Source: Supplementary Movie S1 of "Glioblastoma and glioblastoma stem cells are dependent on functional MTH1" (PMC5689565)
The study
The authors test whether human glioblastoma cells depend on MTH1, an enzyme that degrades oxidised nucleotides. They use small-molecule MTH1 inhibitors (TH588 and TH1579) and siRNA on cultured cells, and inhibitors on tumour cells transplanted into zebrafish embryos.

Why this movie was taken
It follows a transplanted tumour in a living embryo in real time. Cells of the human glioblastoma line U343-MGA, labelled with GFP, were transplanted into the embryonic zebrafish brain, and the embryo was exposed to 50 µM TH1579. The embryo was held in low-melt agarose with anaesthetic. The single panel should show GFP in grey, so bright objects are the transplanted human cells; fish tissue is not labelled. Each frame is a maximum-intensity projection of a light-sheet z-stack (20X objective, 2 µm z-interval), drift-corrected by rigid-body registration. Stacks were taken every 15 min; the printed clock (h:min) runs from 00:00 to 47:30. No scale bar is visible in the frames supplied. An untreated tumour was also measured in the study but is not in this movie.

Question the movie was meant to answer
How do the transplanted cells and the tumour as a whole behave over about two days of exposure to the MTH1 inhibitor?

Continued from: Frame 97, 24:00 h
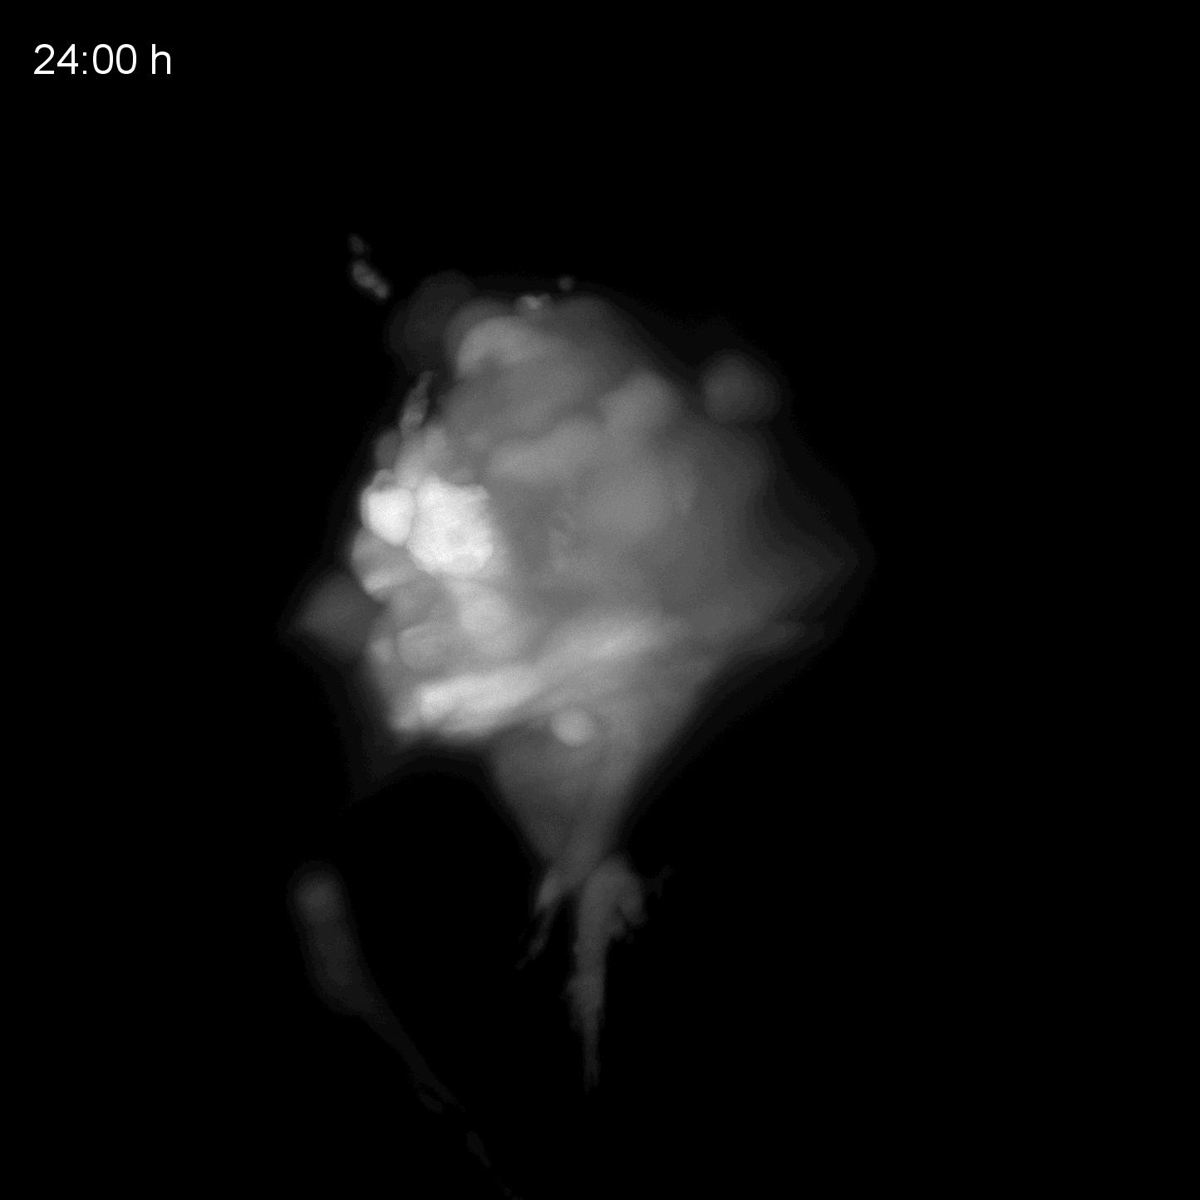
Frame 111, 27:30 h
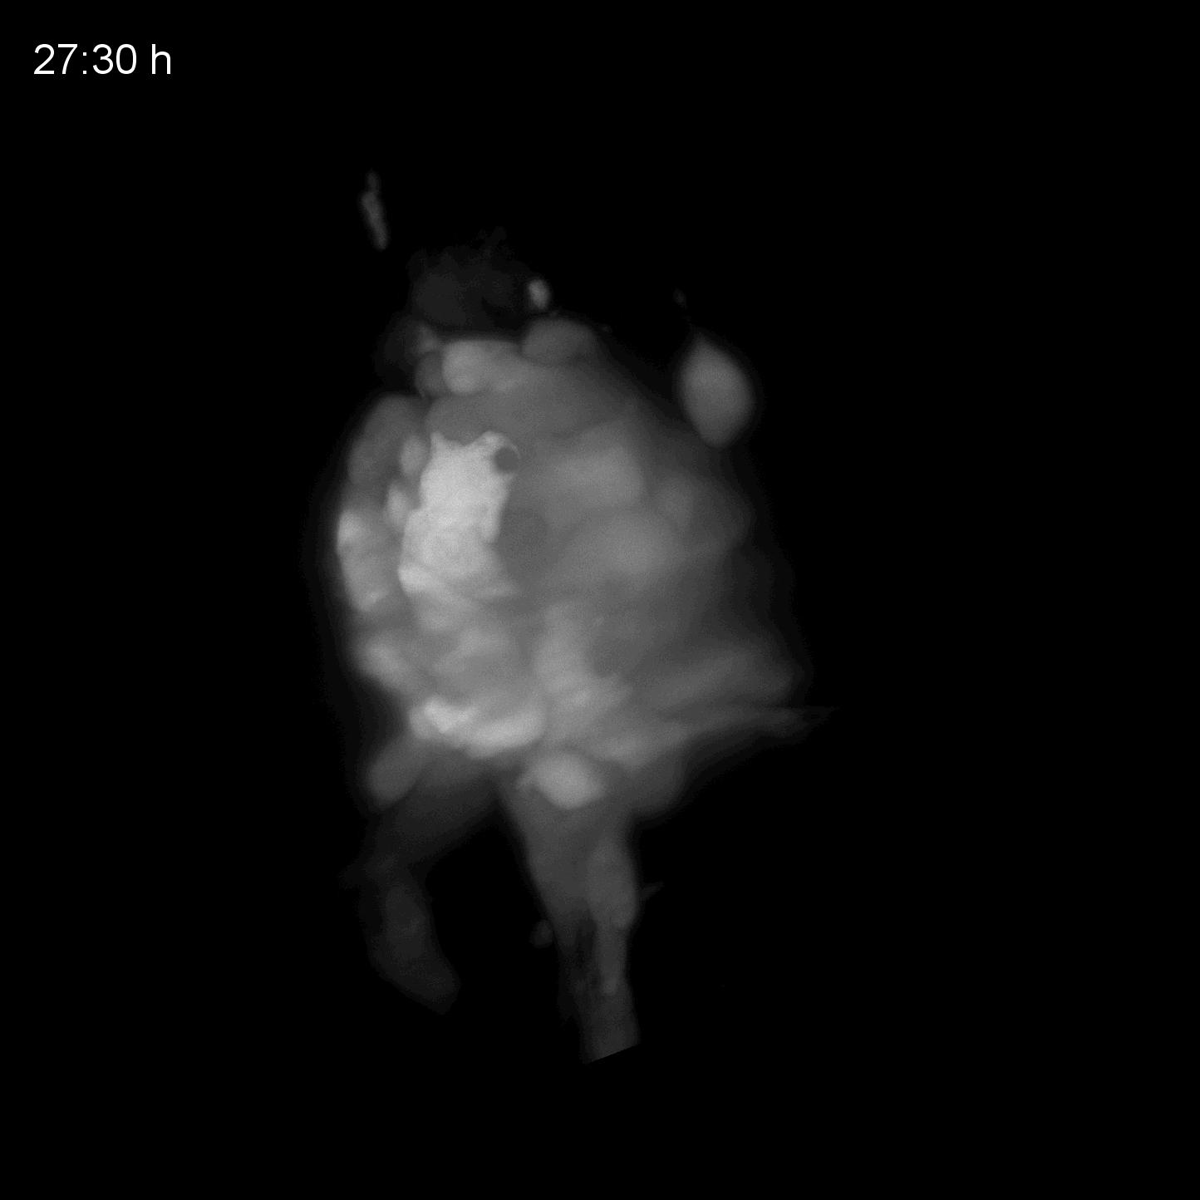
The tumour keeps invading while cells at its edge break down. The bright cell at the flank, round for about three hours, becomes lobed at 25:45 (arrowed), swells around a dark hole at 26:00, is ragged at 26:15, is round but dimmer at 26:30, and is no longer recognisable by 27:00. This violent surface activity and loss of GFP suggest death after prolonged rounding, which would fit failed mitotic arrest under TH1579. However, the smooth oval lobes left beside it could also be a cell respreading after a disturbed mitosis, and I see no chromosomes. Its bright neighbour instead spreads, drawing out pointed edges, one curving around a dark space. Just above the mass, a weakly labelled cell frays at its rim from 26:30 and is patchy by 27:30, probably another death.

A new process leaves the lower margin by 24:45 and meets the detached cell at about 25:00, supporting use of a shared route. The detached cell is spindle-shaped at 25:45, then splays and shortens, probably changing its grip. The other column lengthens until about 25:00 and then mostly thickens; its later straight end is an imaging boundary, not retraction. The isolated rounded cell above forms a pointed process by 26:15, so rounding need not mean death. Neither clear division nor mass collapse is visible.

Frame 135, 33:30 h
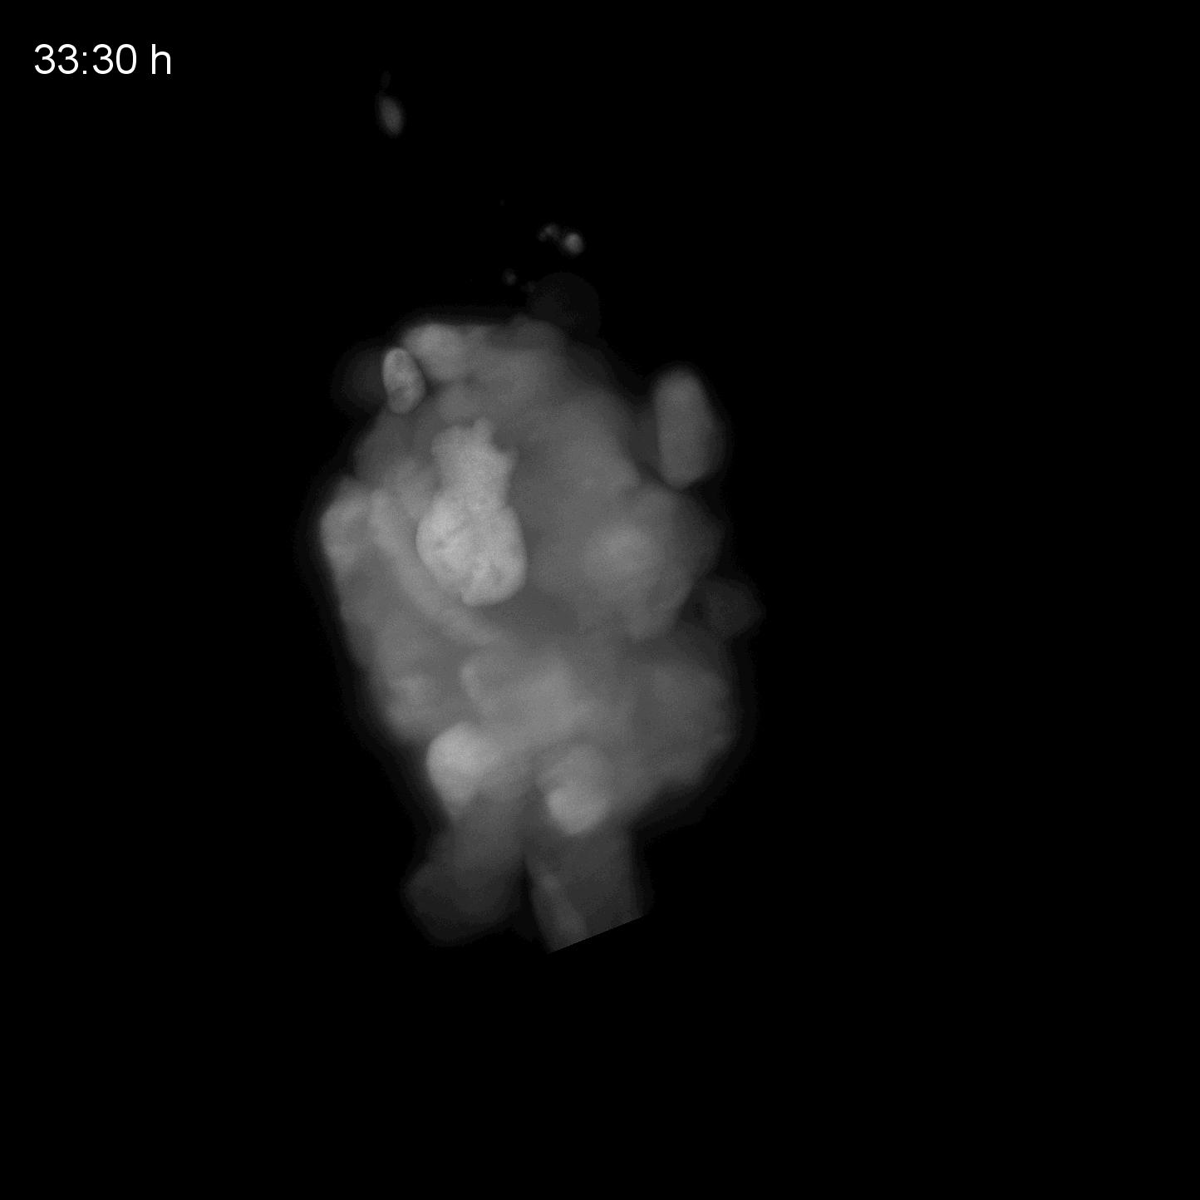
The glioblastoma cells are pulling in their protrusions, so invasion has paused or partly reversed. The tapering processes on the flank shorten after 30:30 and give way to a blunt margin by 33:30. The detached lower cell loses its spindle shape and draws up to the tumour as a broad lobe, probably as its leading grip releases and actomyosin contracts, though embryo rotation could foreshorten it. The other column's cut end is an encroaching imaging boundary, so its length cannot be judged.

Cells in the mass also round up: the bright lower-margin band becomes compact by 30:30, and the brightest signal gathers into a bulbous, mottled body with a short neck. Delayed drug stress or mitotic disruption could contribute, but other cells have rounded reversibly here. A smooth, lobed cell fills the arrowed cell's former site by 28:30, keeping respreading possible there.

Above the mass, the frayed dim cell disperses into faint specks by about 28:30, consistent with death and clearance, while a bright fragment sits against another dim, round cell. At the upper margin a smooth, drop-shaped body with a tail appears by 31:30 beside a fainter lacy one; by 33:00 they form a single mottled oval around a dark hole. It could be a vacuolated, stressed cell or a host phagocyte filled with GFP debris. The mass is more compact, but lost volume is not established.

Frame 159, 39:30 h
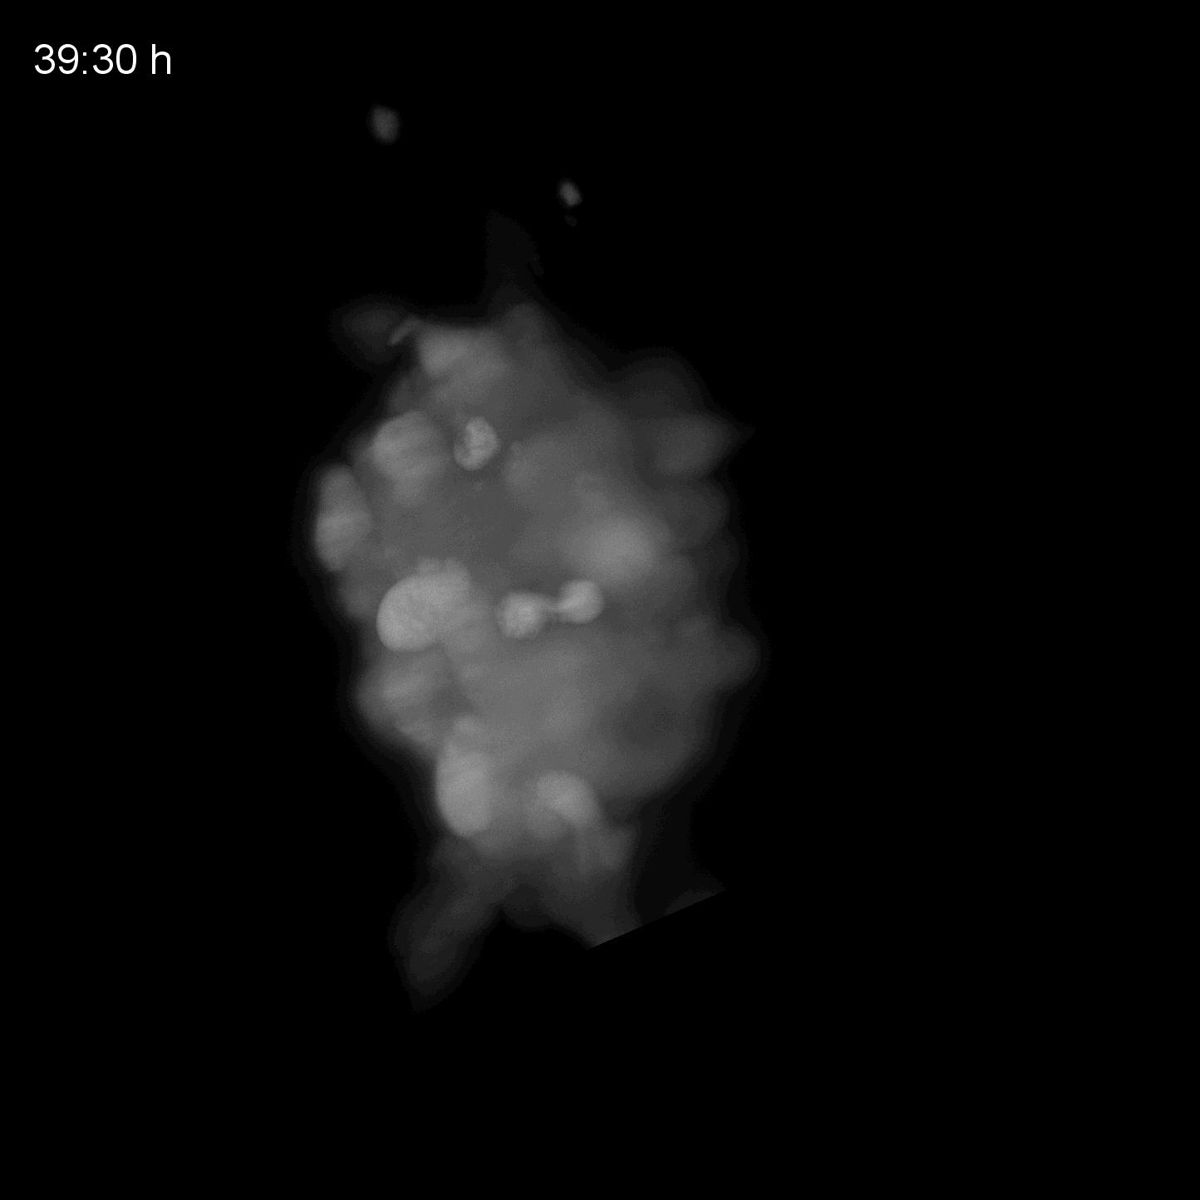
The brightest glioblastoma mass breaks apart while the tumour around it starts invading again. It turns from bulbous to lobed by 35:15 to 35:30, is ragged at 36:00, and from 36:15 much of it is beads, a rapid fragmentation that fits apoptosis. A bright neighbour survives alongside, so the mass was probably at least two overlapping cells; the survivor is a smooth, rounded body by 38:00 and stays so.

The fragments then gather. The mottled oval body at the upper margin moves toward the beads at 36:45, cannot be told from them at 37:00, and a mottled body of similar look lies among them from 37:15, after which the loose beads dwindle. This could be a phagocyte collecting debris, although zebrafish microglia did not engulf human U87 or U251 glioma cells in other work (PMC5124743), so passive clumping remains possible. A curved string becomes two knobs joined by a thin bridge at 39:30. That pair resembles dividing daughters, but its origin in debris argues against cytokinesis. TH1579 may have contributed to the death, though the trigger cannot be seen.

The lower lobe re-extends from 33:45 into a long, tapering process, and points form at the upper margin and flank, so the earlier retraction was temporary. The round lower-margin cell elongates by 38:30 without visible division. The main mass persists.

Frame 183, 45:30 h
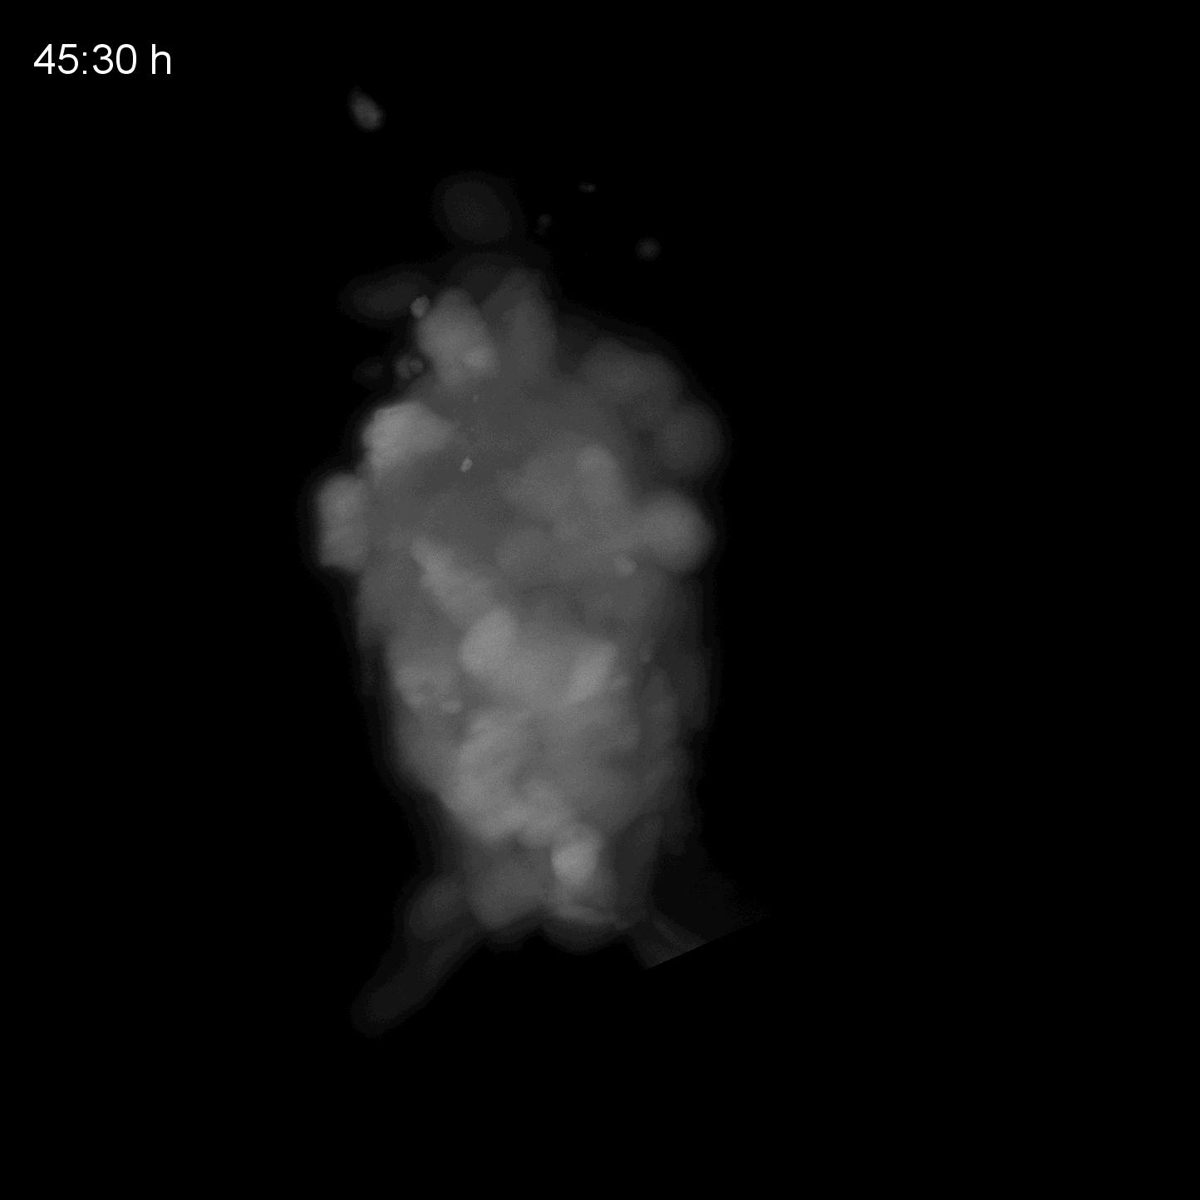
The tumour is clearing the debris of its dead cells while survivors keep reshaping and moving. At the arrowed site, the compact mottled body sheds beads by 40:30, scatters through 42:30 and leaves little but one speck from 43:30, consistent with late breakdown of engulfed or loose apoptotic debris. The paired knobs draw close at 40:30, then one turns grainy and faint by 41:00 and the other dims until neither is distinct at 44:30. Neither spreads as a daughter cell should, which further favours debris over cytokinesis.

The bright cell that survived beside the fragments is round at 40:30, lobed at 41:00 and again from 42:00 to 42:30, carries small blebs to 43:30, and is smooth at 43:45. It then moves inward from the flank to the middle of the mass by 44:00, with no sign of dividing, and by 45:30 appears as a smaller oval. Repeated blebbing with recovery, in a cell rounded for most of the time since 38:00, would fit disturbed mitosis, but stress or amoeboid movement could look the same.

At the upper margin, a pointed process becomes a separate faint oval body, probably another cell detaching, while the lower process persists, longer and thinner. The mass narrows but lengthens, so cell rearrangement or embryo rotation may explain its shape; shrinkage is unproven.

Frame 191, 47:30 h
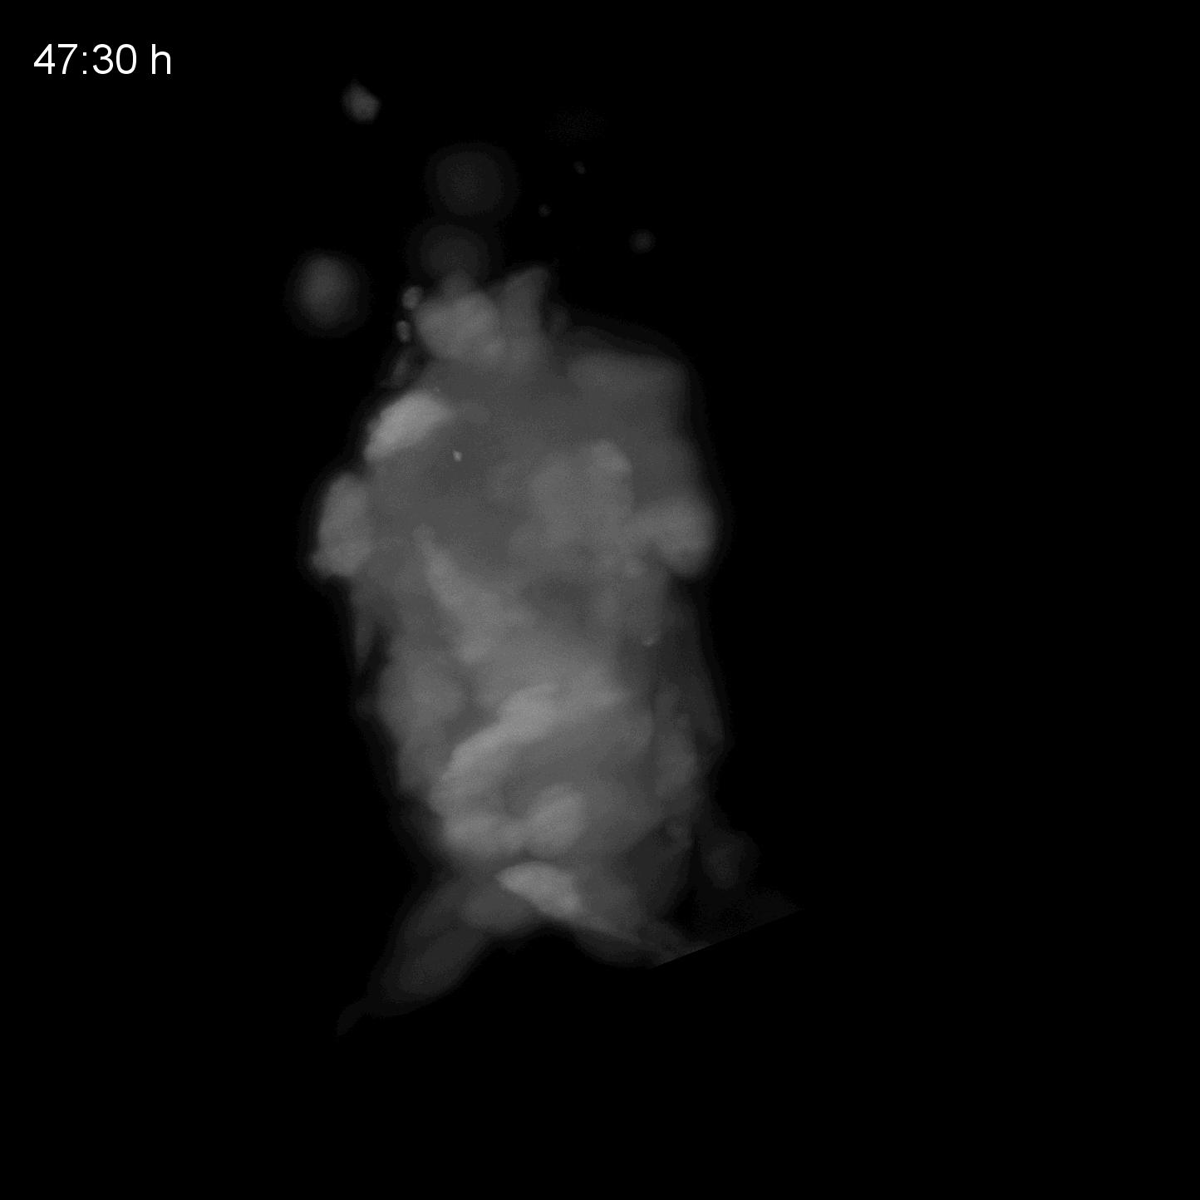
The bright survivor that moved into the centre now breaks up while its neighbours stay motile. It shrinks as a smooth oval to 46:00, a bright sphere sits at its place at 46:15, a string of beads at 46:30 and scattered pieces at 46:45, almost gone by 47:30. This is the fastest apoptosis-like sequence so far, probably caspase-driven blebbing followed by dispersal or engulfment. A second bright sphere lies just beside the cell at 46:00 only; it may have moved onto it and be what is seen at 46:15, so contraction of the oval itself is likely but not certain. Death after hours of rounding without division would fit failed mitosis under TH1579, but apoptotic cells also contract, and no chromosomes are visible.

A nearby cell extends a thin process toward the flank by 46:30 and withdraws it by 47:15. The round lower-margin cell flattens again, and cells above it align into a long band. The lower process broadens but keeps a fine leading tip. Above the mass, two faint elongated bodies give way to one brighter round body by 47:15, perhaps a detached cell rounding up.

After two days, cells die individually, yet the tumour persists and invades. The only clear division came at 01:30, and without the untreated tumour neither the scarcity of divisions nor the deaths can be assigned to MTH1 inhibition.

